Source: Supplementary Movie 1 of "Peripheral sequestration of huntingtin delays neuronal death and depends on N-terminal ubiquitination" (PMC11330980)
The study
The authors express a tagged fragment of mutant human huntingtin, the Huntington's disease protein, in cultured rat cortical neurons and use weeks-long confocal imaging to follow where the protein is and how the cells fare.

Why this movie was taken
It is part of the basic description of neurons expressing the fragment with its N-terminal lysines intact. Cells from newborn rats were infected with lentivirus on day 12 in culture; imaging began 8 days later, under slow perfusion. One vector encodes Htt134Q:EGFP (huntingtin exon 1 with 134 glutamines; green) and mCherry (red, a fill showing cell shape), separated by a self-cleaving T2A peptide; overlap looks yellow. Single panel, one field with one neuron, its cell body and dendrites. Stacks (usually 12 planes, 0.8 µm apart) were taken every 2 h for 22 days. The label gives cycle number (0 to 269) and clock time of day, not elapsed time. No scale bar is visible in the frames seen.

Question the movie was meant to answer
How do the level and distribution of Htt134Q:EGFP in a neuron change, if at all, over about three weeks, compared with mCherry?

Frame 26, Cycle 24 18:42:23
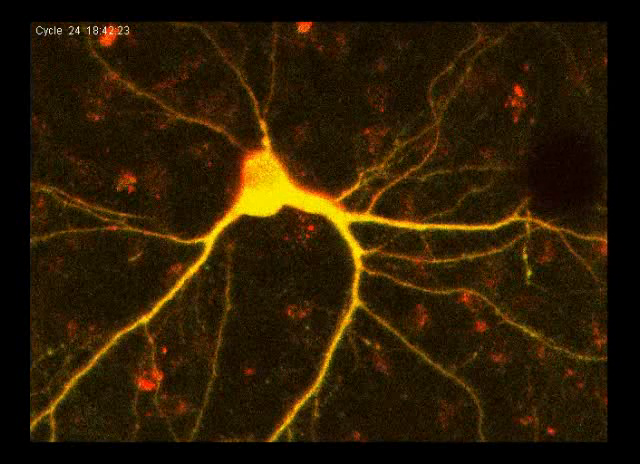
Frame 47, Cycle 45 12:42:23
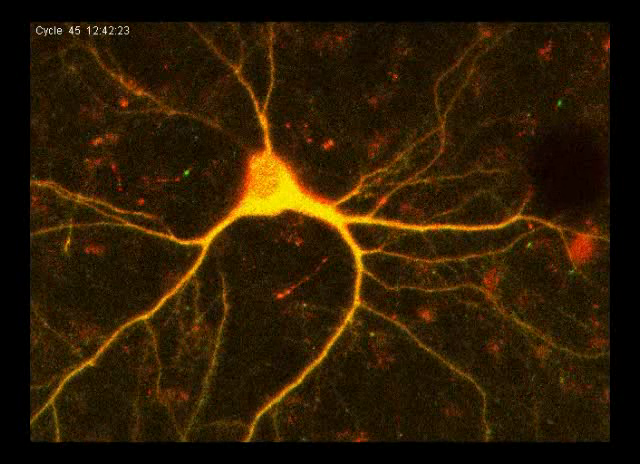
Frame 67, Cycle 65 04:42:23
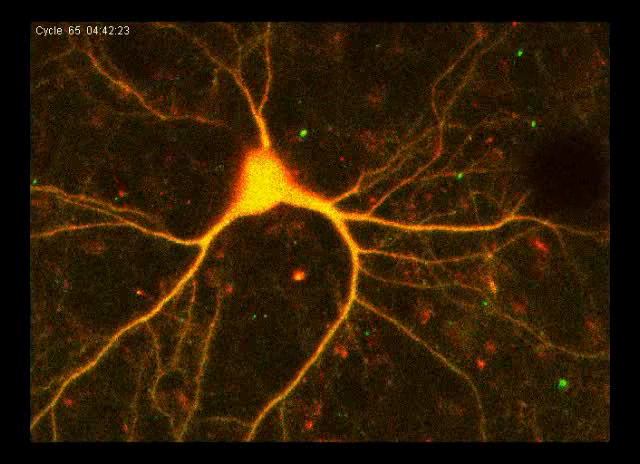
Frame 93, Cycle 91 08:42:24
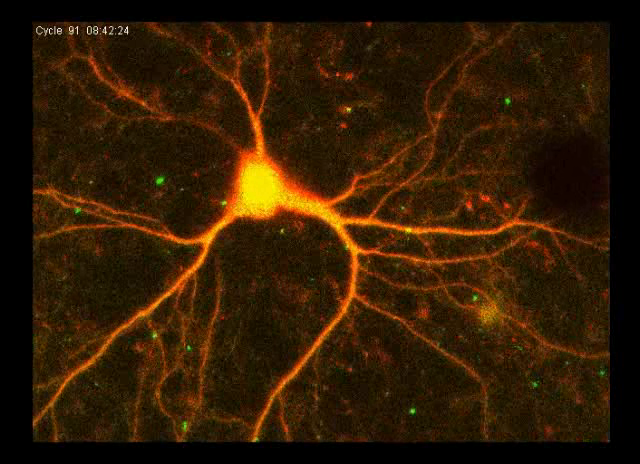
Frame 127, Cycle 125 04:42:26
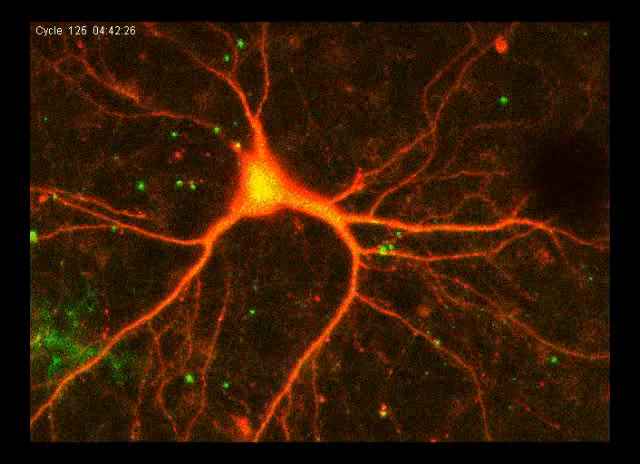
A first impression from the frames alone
The neuron loses nearly all soluble Htt134Q:EGFP while mCherry stays, as compact EGFP-rich puncta build up outside soma and dendrites. Frames: from about cycle 24 the EGFP share of the dendrites falls and reaches a floor near cycle 177. mCherry stays strong and even rises to about cycle 120. Over the same days mCherry-poor EGFP puncta go from none to twenty or more off the soma and main dendrites. Knowledge: T2A couples synthesis of the two products, so a diverging ratio points to fragment turnover, relocation or aggregation rather than general loss of expression. Inference: the neuron may clear its somatodendritic fragment by degradation, by feeding seeds in its own axon that drain the soluble pool by diffusion, or both. Late loss of synthesis masked by long-lived mCherry, and EGFP bleaching, remain possible. The owner of the puncta is unknown.

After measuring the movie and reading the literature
Neuron empties of mutant huntingtin as clumps appear
Over about two weeks one neuron loses almost all of its diffuse mutant huntingtin fragment while its red fill protein persists and bright huntingtin clumps gather outside its cell body and dendrites, which is the main result the source paper already reports.

The movie cannot test the cause: it has no non-aggregating control, no degradation block, no axon marker and no transcript measure. It shows one neuron.

In that neuron the observation holds. Diffuse huntingtin fragment rises, holds and drains from the dendrites, while the red fill from the same transcript persists. Leak-corrected dendrite EGFP is 46 at frame 26, 45 at 61, 26 at 121 and 5 at 181; dendrite red goes from 79 to about 160 by frame 121. One correction: the early fall in EGFP share is mostly red rising. Net EGFP loss begins after frame 61.

Green puncta appear over the same days: none to frame 43, 19 at frame 153, nearly all off the dendrite mask. Injected spots are found off dendrites at least 69 times in 72, but faint ones on dendrites only 13 in 72. Movie 2 repeats the trend more weakly, 1 of 1.

Sequestration with some degradation is the best account, but mainly because of the paper's other experiments: 24 fields with the same trends, axonal assignment, entry of new fragment into aggregates and a lysine mutant that keeps its EGFP. That mutant's averages cover only days 2-6, before most of the wild-type loss, and it blocks ubiquitination as well as aggregation. Two of my measurements do not help the sink reading: puncta in the field account for only about 6% of the lost signal (a weak bound), and the 2 of 14 puncta I could follow in place dim late. A late fall in synthesis and some bleaching are not fully excluded, though the nucleus and hillock changing oppositely under one scan makes bleaching a poor main cause.

None of this is new. Title, abstract and Figs 1-2 report it, and Fig. 2A plots this field. I score it low.

One detail is not described in the text I read. The nucleus starts dimmer than the thick cytoplasm around it, draws level near frame 67, then exceeds it and fades after the dendrites. The ratio rises for 16 of 16 box pairs, with total soma EGFP and red sharpness nearly steady, although against the thin apical dendrite it is above 1 from the start. The paper calls the first distribution quite uniform. Exon 1 is known to occupy both compartments, and its first 17 residues carry an export signal. One clipped neuron cannot show that the shift is general; the existing 24 unclipped stacks could.

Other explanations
1. Degradation dominates, aggregates secondary (about 20%). For: poor in-field balance. Not separable with K6,9R, which blocks ubiquitination and aggregation together (inference).
2. Synthesis falls while long-lived mCherry persists (about 10% as main cause). Against: dendrite mCherry rises to frame 121 while EGFP falls; new HaloTag fragment accumulates for 160 h. Limits: different vector, earlier days; mCherry does not rise between frames 121 and 181, so a late fall in synthesis is not excluded.
3. EGFP bleaching (under 5% as main cause). Against: EGFP rises first; nuclear and hillock EGFP move oppositely at frames 51-79 under the same scan; K6,9R EGFP averages about 1.3-1.5 of start over days 2-6. Late dimming of 2 of 2 traceable puncta does not exclude some bleaching.
4. Display or focus artefact (under 5%). Against: dendrite red sharpness steady at 0.20-0.22 from frame 13 to 169; the loss is in the separate channel panels of Fig. 1C.
5. Puncta from other neurons. Not tested here; some may be. Extracellular deposits: impermeable ligand did not label them, per the paper.

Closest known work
PMC11330980 (opened): same neuron, same observation, same sequestration reading. Nothing in the handed-in finding is left as new; only the nuclear/cytosolic timing in 1 neuron is not described there.
PMC8368079 (opened, passages): yeast inclusions form above a cytoplasmic threshold and shrink when cytoplasmic fragment falls; same sink idea, no axons.
PMC8589980 (opened, passages): lentiviral 72Q exon 1, with or without GFP, in cortical neurons goes mainly to nuclear puncta and inclusions at fixed days; location differs.
PMC5135392 (opened, passages): nuclear/cytosolic ratios of GFP-tagged exon 1 variants in striatal-derived cells; N17 has an export signal. Nearest to the nuclear note, but compares variants, not one neuron over days.
Arrasate 2004 and Hakim-Eshed 2020 known only through the source paper and its review file; not opened.

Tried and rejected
Single-frame puncta detector: flat 19-34 from noise, replaced by a 5-frame median with injected-spot control. Raw G/R in dendrites: unsafe because of leak and clipping. Mass balance kept only as a weak bound. Bleach check on persistent puncta: only 2 of 14 traceable, both dim late, inconclusive; my earlier statement that puncta brighten is withdrawn as an argument against bleaching. Movie 2 soma: defocused and mostly red. Microglia as cause: first seen near frame 125, after the fall begins. Not runnable here: non-aggregating control, degradation block, transcript level, axon fill. Searches for a time-resolved nuclear shift found no match in titles and openings.

